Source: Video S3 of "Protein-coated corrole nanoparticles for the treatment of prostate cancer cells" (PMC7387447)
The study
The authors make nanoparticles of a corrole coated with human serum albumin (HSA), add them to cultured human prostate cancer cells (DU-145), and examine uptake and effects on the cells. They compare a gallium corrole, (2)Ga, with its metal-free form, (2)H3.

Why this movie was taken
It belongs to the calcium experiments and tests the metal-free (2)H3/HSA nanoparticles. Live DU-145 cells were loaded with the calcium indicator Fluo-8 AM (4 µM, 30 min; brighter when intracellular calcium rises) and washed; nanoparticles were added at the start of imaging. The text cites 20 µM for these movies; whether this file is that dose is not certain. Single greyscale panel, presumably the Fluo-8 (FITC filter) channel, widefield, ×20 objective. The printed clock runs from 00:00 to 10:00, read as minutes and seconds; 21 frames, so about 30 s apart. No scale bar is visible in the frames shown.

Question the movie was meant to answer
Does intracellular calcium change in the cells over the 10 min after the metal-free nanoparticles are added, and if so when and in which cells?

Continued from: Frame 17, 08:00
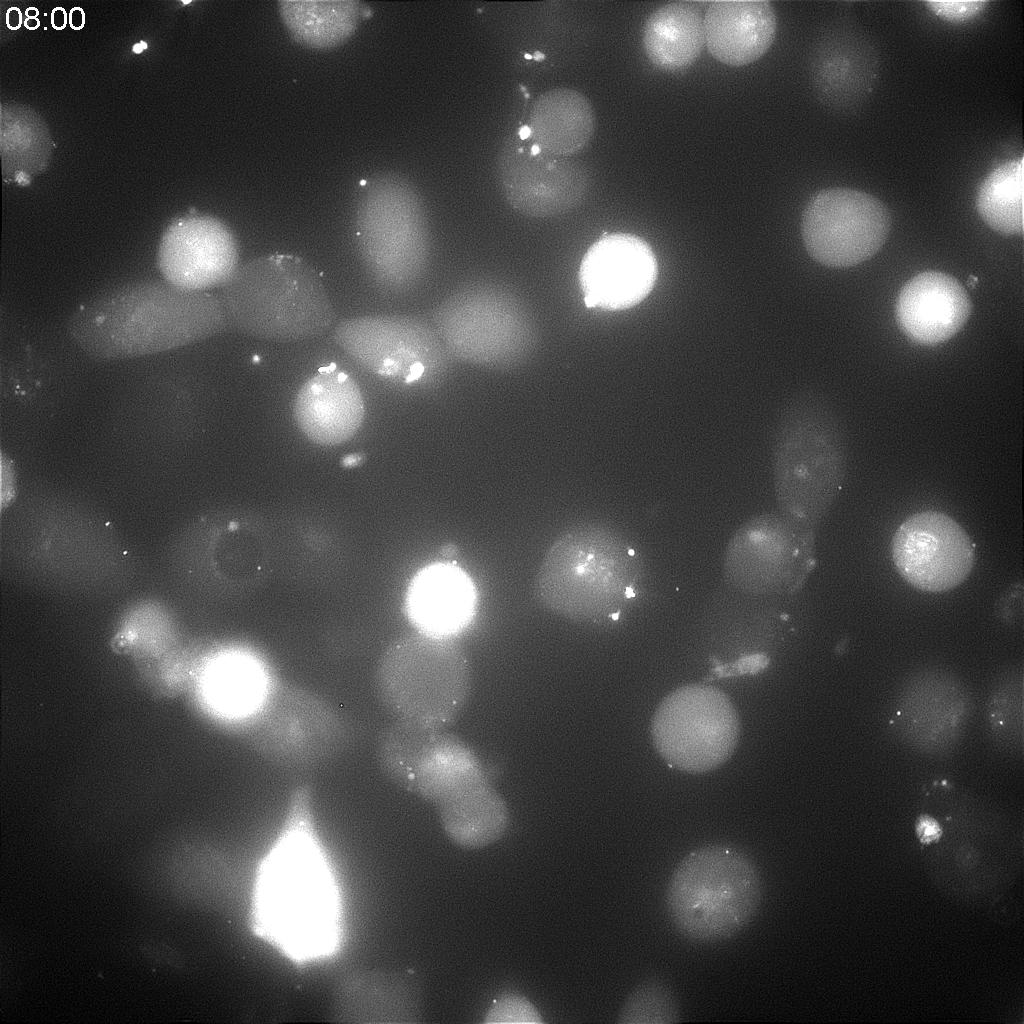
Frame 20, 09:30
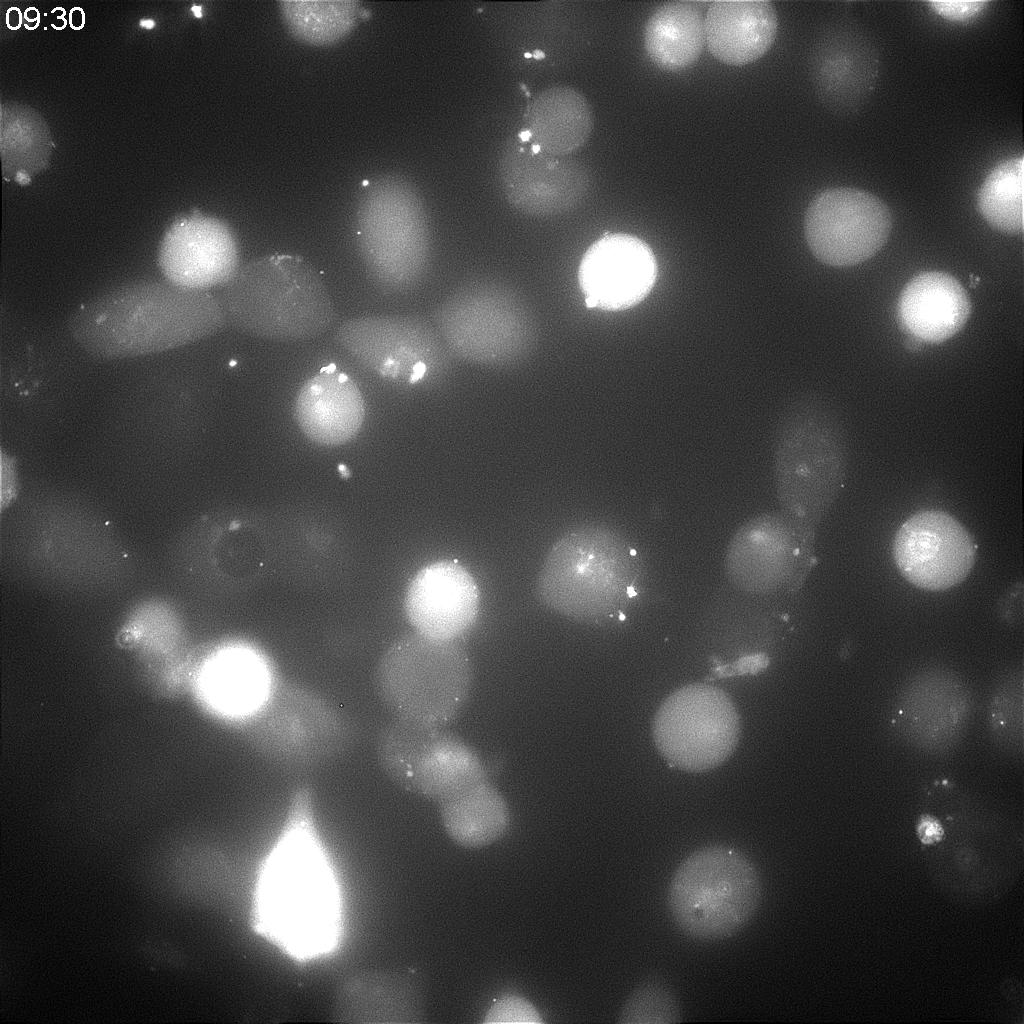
The second DU-145 cell to flare has cleared its calcium surge, so its rise is a transient too. Saturated at 08:00, it is back by 08:30 to the graded Fluo-8 signal it had at 07:30, then fluctuates slightly to 09:30. Pumps and store refilling probably removed the surge within 30 seconds. Its retained dye and stable outline argue against gross rupture. The faint bud disappears by 08:30, which fits a retracted bleb, a protrusion too dim to see at lower calcium, or departing debris. Its touching neighbour never responds.

The cell that flared at 03:00 and its right-hand neighbour also dim together, mostly by 08:30, as they had risen together. Their shared second rise was therefore reversible and lasted about a minute or slightly more, longer and weaker than the first cell's flare. The tapered cell instead stays saturated, consistent with sustained calcium elevation.

A faint bud is now visible on a bright rounded cell at the far right, without a clear calcium surge; blebbing or debris could explain it. Most cells remain steady, so responses are still sporadic and cell-specific.

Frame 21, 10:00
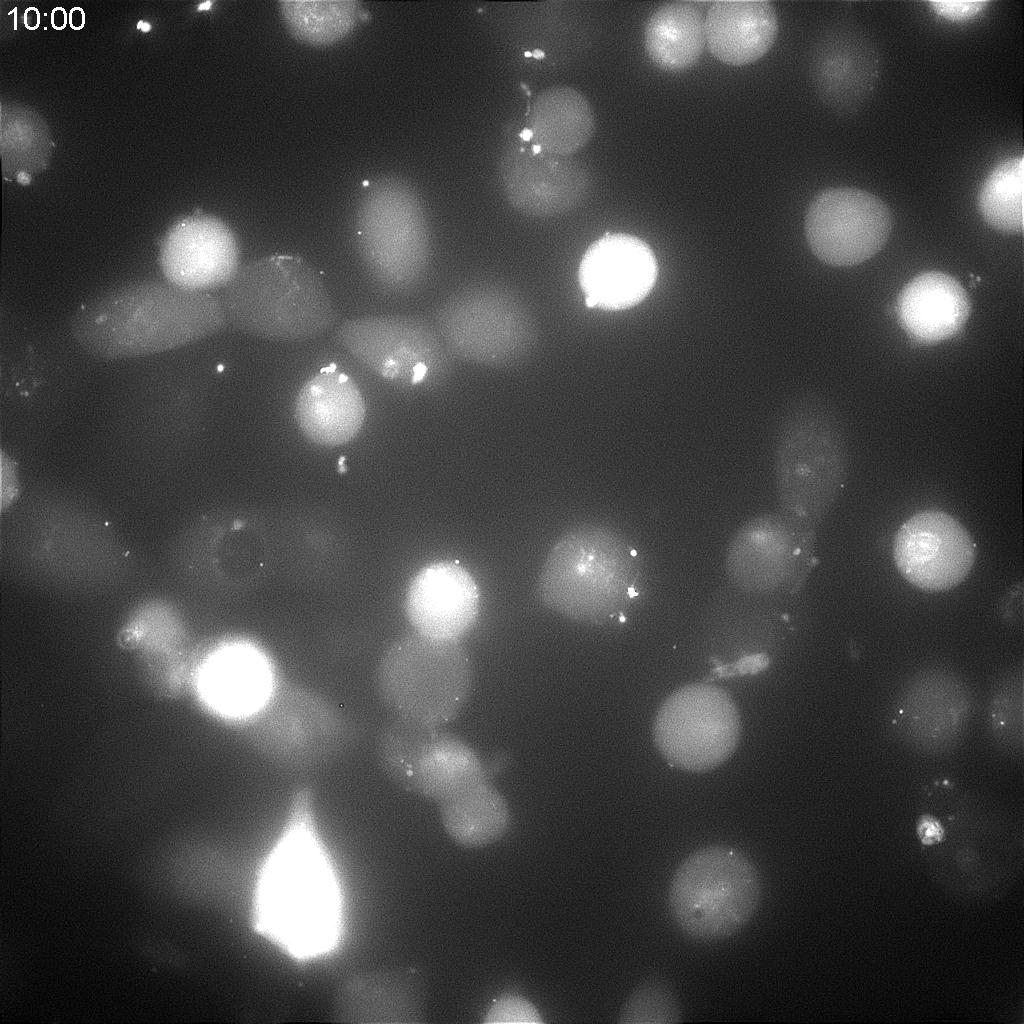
Most DU-145 cells end the ten minutes with their calcium balance intact: Fluo-8 brightness barely changes in this last interval, and no wave joins neighbours. The cell that flared at 03:00 stays dim, and the second responder shows no new surge. The tapered cell remains saturated and broadly keeps its shape and dye, so calcium entry or leak probably still at least matches removal.

The bud on the far-right rounded cell shrinks to a trace within 30 seconds, while a small new bump shows on another side of the same cell, with no clear calcium surge. Buds that come and go at different sites suggest blebbing, in which the membrane swells off the actin cortex and is pulled back, more than one passing piece of debris.

The dim rimmed cell left of centre has a nucleus darker than its surroundings. The nucleus was already the darker part at 00:00, before the diffuse signal fell, so this does not show that the fall was a leak. Low resting calcium with dye held in organelles remains as likely.

Overall, calcium responses are sparse, mostly unsynchronized and, except in the tapered cell, reversible. They cannot be assigned to the nanoparticles from this field alone; saturation hides some rises, and slower, uptake-dependent effects remain untested.

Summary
DU-145 cells keep cytosolic calcium low by pumping it out of the cell and into the ER; Fluo-8 brightens when entry or store release outpaces removal. At 00:00 the cells were already uneven, many of them rounded, and one dim cell lost diffuse signal by 00:30, through falling calcium or dye leakage. No population-wide surge followed. One flat cell flared at 03:00 and recovered by 03:30. It rose again modestly at 07:30, together with its right-hand neighbour, and both fell mostly by 08:30. The large tapered cell climbed from 02:30, was largely saturated by 06:30 and stayed so to 10:00, so its calcium probably remained high. A rounded cell crept up from 06:30, flared at 08:00 and was back to its 07:30 level by 08:30. Neither flare visibly spread to touching cells, though the shared rise at 07:30 leaves room for weak coupling or a common stimulus.

Several other rounded cells, including one far to the right, brightened gradually. This could be slow calcium accumulation, but the space between cells brightened too, so glare, dye release or acquisition drift may contribute.

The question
Partly. Fluo-8 signal changes strongly in three cells: the flat cell (03:00, recovered by 03:30), the tapered cell (from 02:30, then sustained) and the rounded cell above a spread neighbour (08:00, recovered by 08:30). These changes most likely report calcium. The joint rise of the flat cell and its neighbour at 07:30 is smaller but probably real; slow brightening elsewhere is less certain.

The paper's other movies put this in scale. With the gallium particles (20 µM by file order), most cells surged together from about 02:00, and the saturated part of the field grew from under 2% to about 24% by 04:00. Nothing like that happens here, so the metal-free particles did not produce that response in this field. With HSA alone, no cell flared abruptly and most faded, although a few brightened slowly for minutes. A second metal-free field also showed no abrupt whole-cell flare. The flares here are therefore absent from one control field and one sister field, too few to say whether the particles caused them. Sampling every 30 s could miss spikes, there is no pre-addition baseline, and saturation hides rises in the brightest cells. Indicator loading itself can provoke calcium spikes lasting tens of seconds, as fluo-4 does in brain-slice neurons [PMC2835761].

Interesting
First, the flat cell recovered within 30 s, whereas the tapered cell rose for minutes and was still high 7.5 min after its rise began. Cells may differ in pump capacity, stores or membrane damage. The contrast is clear, its cause unknown. Faster, unsaturated ratiometric imaging in calcium-free medium, with thapsigargin and a membrane-impermeant dye, would separate these.

Second, a drifting ringed body reached the flat cell at 02:30 and apparently slid along its contact with the rounded cell at 03:00, the moment of the flare. It then lingered on the rounded cell without any response there. Contact may have triggered a brief channel opening or a small resealed tear, but this is one coincidence, and similar bodies drift through the HSA-only movie. Touching cells with inert beads while imaging calcium would test it. My confidence is low.

Third, fine puncta in the touching spread cells at left lose about a third of their contrast, steadily from the start rather than at one moment. Dye or calcium could be leaving organelles, but bleaching or refocusing could look the same. My confidence is low. Organelle markers, confocal stacks and matched HSA controls would help.

